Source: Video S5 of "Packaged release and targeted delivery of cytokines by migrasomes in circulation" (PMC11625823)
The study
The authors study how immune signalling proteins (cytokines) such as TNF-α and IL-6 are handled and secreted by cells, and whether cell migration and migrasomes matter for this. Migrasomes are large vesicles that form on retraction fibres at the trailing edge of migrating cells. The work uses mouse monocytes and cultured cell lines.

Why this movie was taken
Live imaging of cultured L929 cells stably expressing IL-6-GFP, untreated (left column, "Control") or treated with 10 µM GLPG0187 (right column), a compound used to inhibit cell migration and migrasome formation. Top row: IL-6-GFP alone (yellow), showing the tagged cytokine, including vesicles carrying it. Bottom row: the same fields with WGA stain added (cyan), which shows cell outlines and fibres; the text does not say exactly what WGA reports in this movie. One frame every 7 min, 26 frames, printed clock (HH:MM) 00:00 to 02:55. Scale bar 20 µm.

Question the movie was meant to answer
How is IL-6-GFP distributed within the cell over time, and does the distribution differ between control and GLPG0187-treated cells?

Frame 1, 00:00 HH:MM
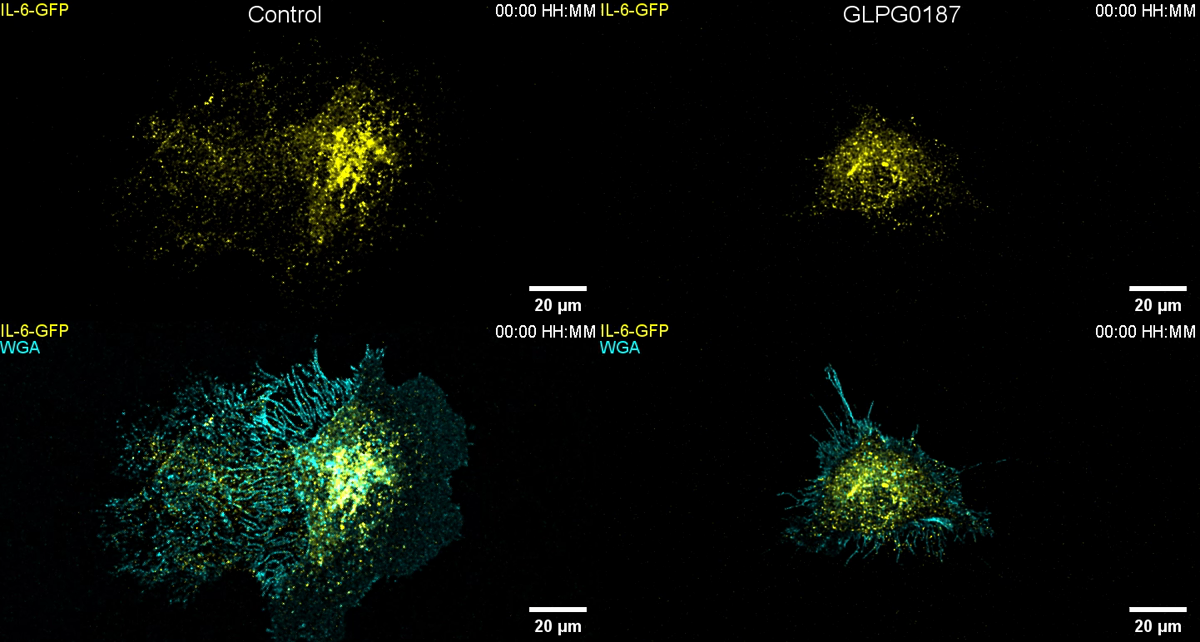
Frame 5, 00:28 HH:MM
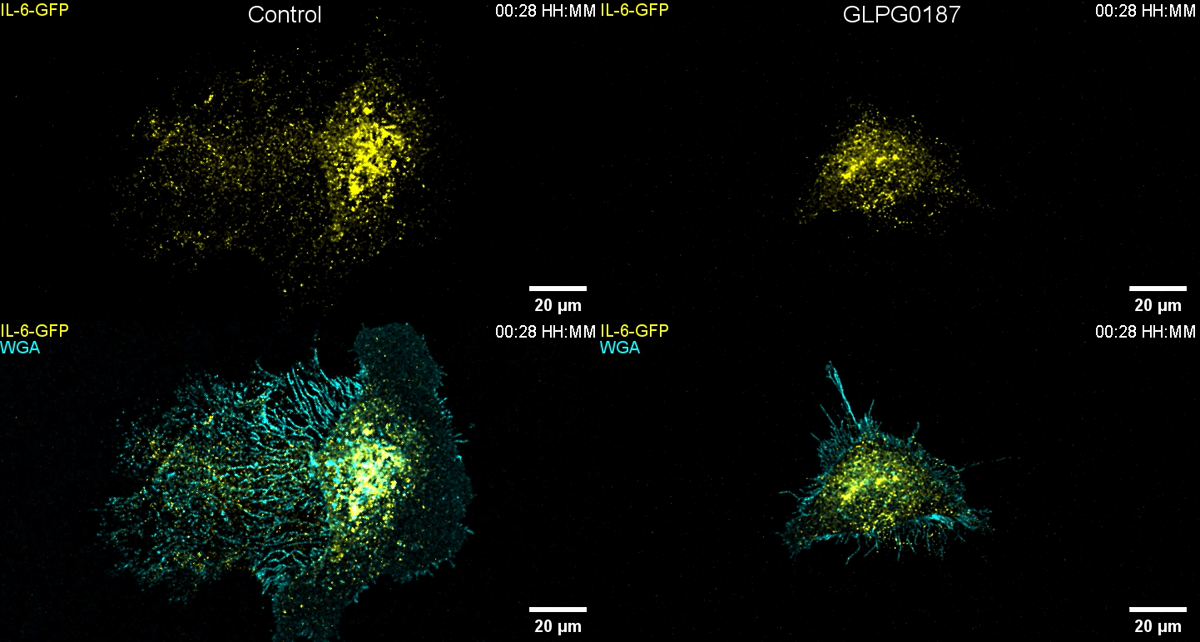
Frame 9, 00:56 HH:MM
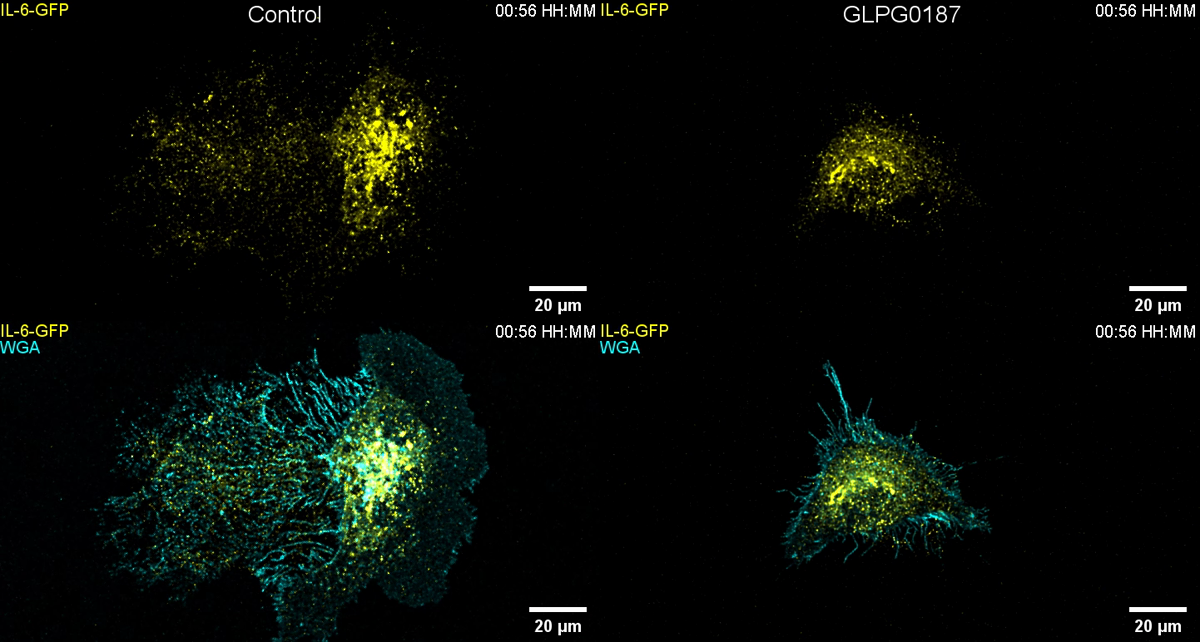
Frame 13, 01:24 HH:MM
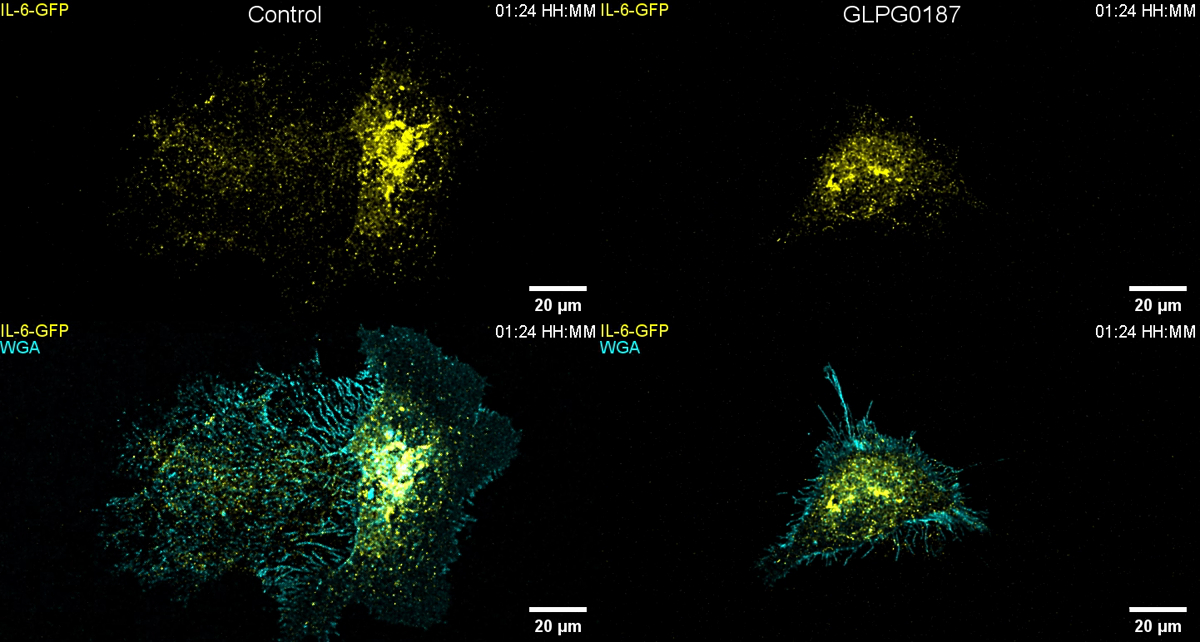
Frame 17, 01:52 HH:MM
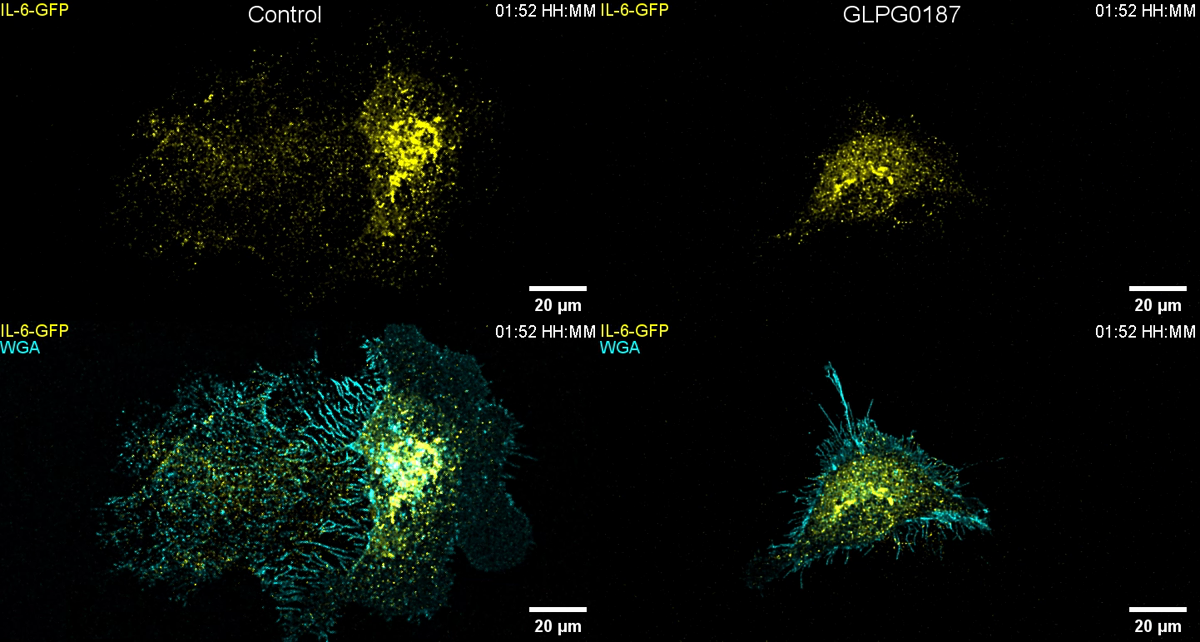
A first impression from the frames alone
The strongest WGA-positive fibres carry little IL-6, while the finer central trail is rich in it. Seen: the flank patch of long, bright, curved fibres stays nearly free of IL-6-GFP puncta throughout, whereas the neighbouring central trail is densely speckled with them. The amount of anchored membrane therefore does not predict IL-6 load. Inference: cargo may be deposited mainly along the path of the cell body, where secretory carriers are dense, and flank fibres drawn from lamella-like membrane may be poor because lamella contains few carriers. This would make IL-6 release a matter of where the body passes rather than of fibre formation as such. Alternative: flank fibres had their cargo removed earlier, or are drawn from membrane that excludes carriers.

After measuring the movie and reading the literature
Fibres beside the cell's path carry little cytokine
In one crawling cell, strong membrane fibres pulled out at the side carried little of the immune signal IL-6 from the moment they were uncovered, while the strip behind the cell body carried several times more, and two other filmed cells showed a similar central bias for TNF-alpha.

What could not be tested comes first: no migrasome marker, carrier marker or cytosolic control is in these movies, so cause is inferred and 'cargo inside fibres' is not shown.

As this L929 cell crawls it leaves a wide carpet of WGA-stained fibres. IL-6 in the top flank stays at 3-4 units for the whole movie against 17-21 in the central trail, although WGA there is at least as high. A lower flank patch is just as poor in IL-6, but its fibres are not brighter than central ones, and the top ones are only about 15% wider. So 'the strongest fibres carry least' rests on one patch of one cell.

Matching for age keeps the result: at 21 min after exposure, IL-6 per WGA is about 0.06 in the top flank and 0.57 in the centre, and the centre has more IL-6 in 12 of 13 exposure frames and less WGA in 13 of 13. The top flank was poor before the cell left it and from the first frame after, so later loss is not the main cause there.

The wider claim, less cargo per WGA away from the path, holds in 3 of 3 cells with WGA: this one, S4 (19 of 22 exposure frames) and THP-1 in S3 (20 of 24), both with TNF-alpha. In those two, WGA also falls to the side, so they do not repeat the opposite trend. S7 and S6 show no WGA.

The best explanation is supply: side lamella has few carriers, so its fibres receive little. IL-6 present 7-14 min before exposure goes with what is left (rho 0.71). Supply is not all: in S4 and S3 the side bands held sizeable TNF beforehand and kept little. The lower wing of the IL-6 cell looked like a strong exception, 42 units before and 5.5 left, but most of that IL-6 moved on with the rear before the ground was uncovered (44 to 9). Part of the central IL-6 is stationary and off bright WGA, and may be substrate deposit. The flatter BAPTA trail in S7 leaves fast loss open.

The paper reports rear polarity and almost none at the leading edge; Fig. 2c prints this cell without comment on the flank. The nearest paper, PMC11291916, reports rear carriers and vesicle number along the trail. What remains new is a lateral measurement that follows mostly from known polarity. Its use is a caution: fibre amount is a poor stand-in for cytokine left. Deciding test: tetraspanin-4, IL-6 and a cytosolic marker in many cells, against distance from the body track.

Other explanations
1. Side fibres lost cargo earlier: 0.1. Against: the top flank was poor before and from the first frame of exposure; central IL-6 falls only 21 to 17 over 3 h. For: with exocytosis blocked, the S7 trail is flatter (about 8-17 across most of its width, control 10-38), one cell each; loss within 7 min or while still attached is not excluded. 
2. Much central IL-6 is deposit on the substrate, not fibre cargo: 0.2. For: stationary signal between fibres (off-fibre pixel correlation 0.31 at 1 frame, 0.37 at 20); on the central box IL-6 holds while WGA falls 48 to 21; about 45% of central IL-6 is off strong WGA by frame 26; in the newest central trail only 56-59% of puncta touch WGA. Against: that still exceeds chance (26-35%), as do older zones (0.68-0.90 vs 0.38-0.72). 
3. Side membrane excludes carriers: 0.05, not separable from lack of supply. 
4. Focus, display or bleed-through: 0.05; fibres are sharp in both zones of one image; clipping alters the ratio, not the order.

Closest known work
Nearest, opened in passages (its figures not seen): PMC11291916. Same: in L929 cells secretory carriers sit at the rear with little at the front, enter migrasomes, and vesicle number varies with a migrasome's distance from the cell body. Differs: distance along the trail, not to the side; no cargo per fibre membrane in the passages read. Left as new: a measured lateral fall of IL-6 per WGA, and one flank where WGA and IL-6 run opposite. 
PMC11625823 (source, opened): prints the cell, does not describe this. 
PMC11081009 (abstract only): says retraction fibres also come from retracted lamellipodia; no cargo comparison there. 
PMC9091308 (abstract only): EV-rich trails, a different question. Seven searches listed no report of lateral cargo differences.

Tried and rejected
My first report said carrier density is not sufficient at the lower wing; a check weakens this, since carriers had mostly left before exposure. Its 'more than tenfold' for S4 is corrected to 6-10 fold at 24-40 px. Two masks joined the dense trail to the cell, so only frames 8-26 were used. Cumulative IL-6 residence: rho 0.49, weight -0.07 once axis position is in. Fibre thickness as cause: about 15% at most. Later cargo loss: rejected as main cause for the top flank only. S6 has no WGA.

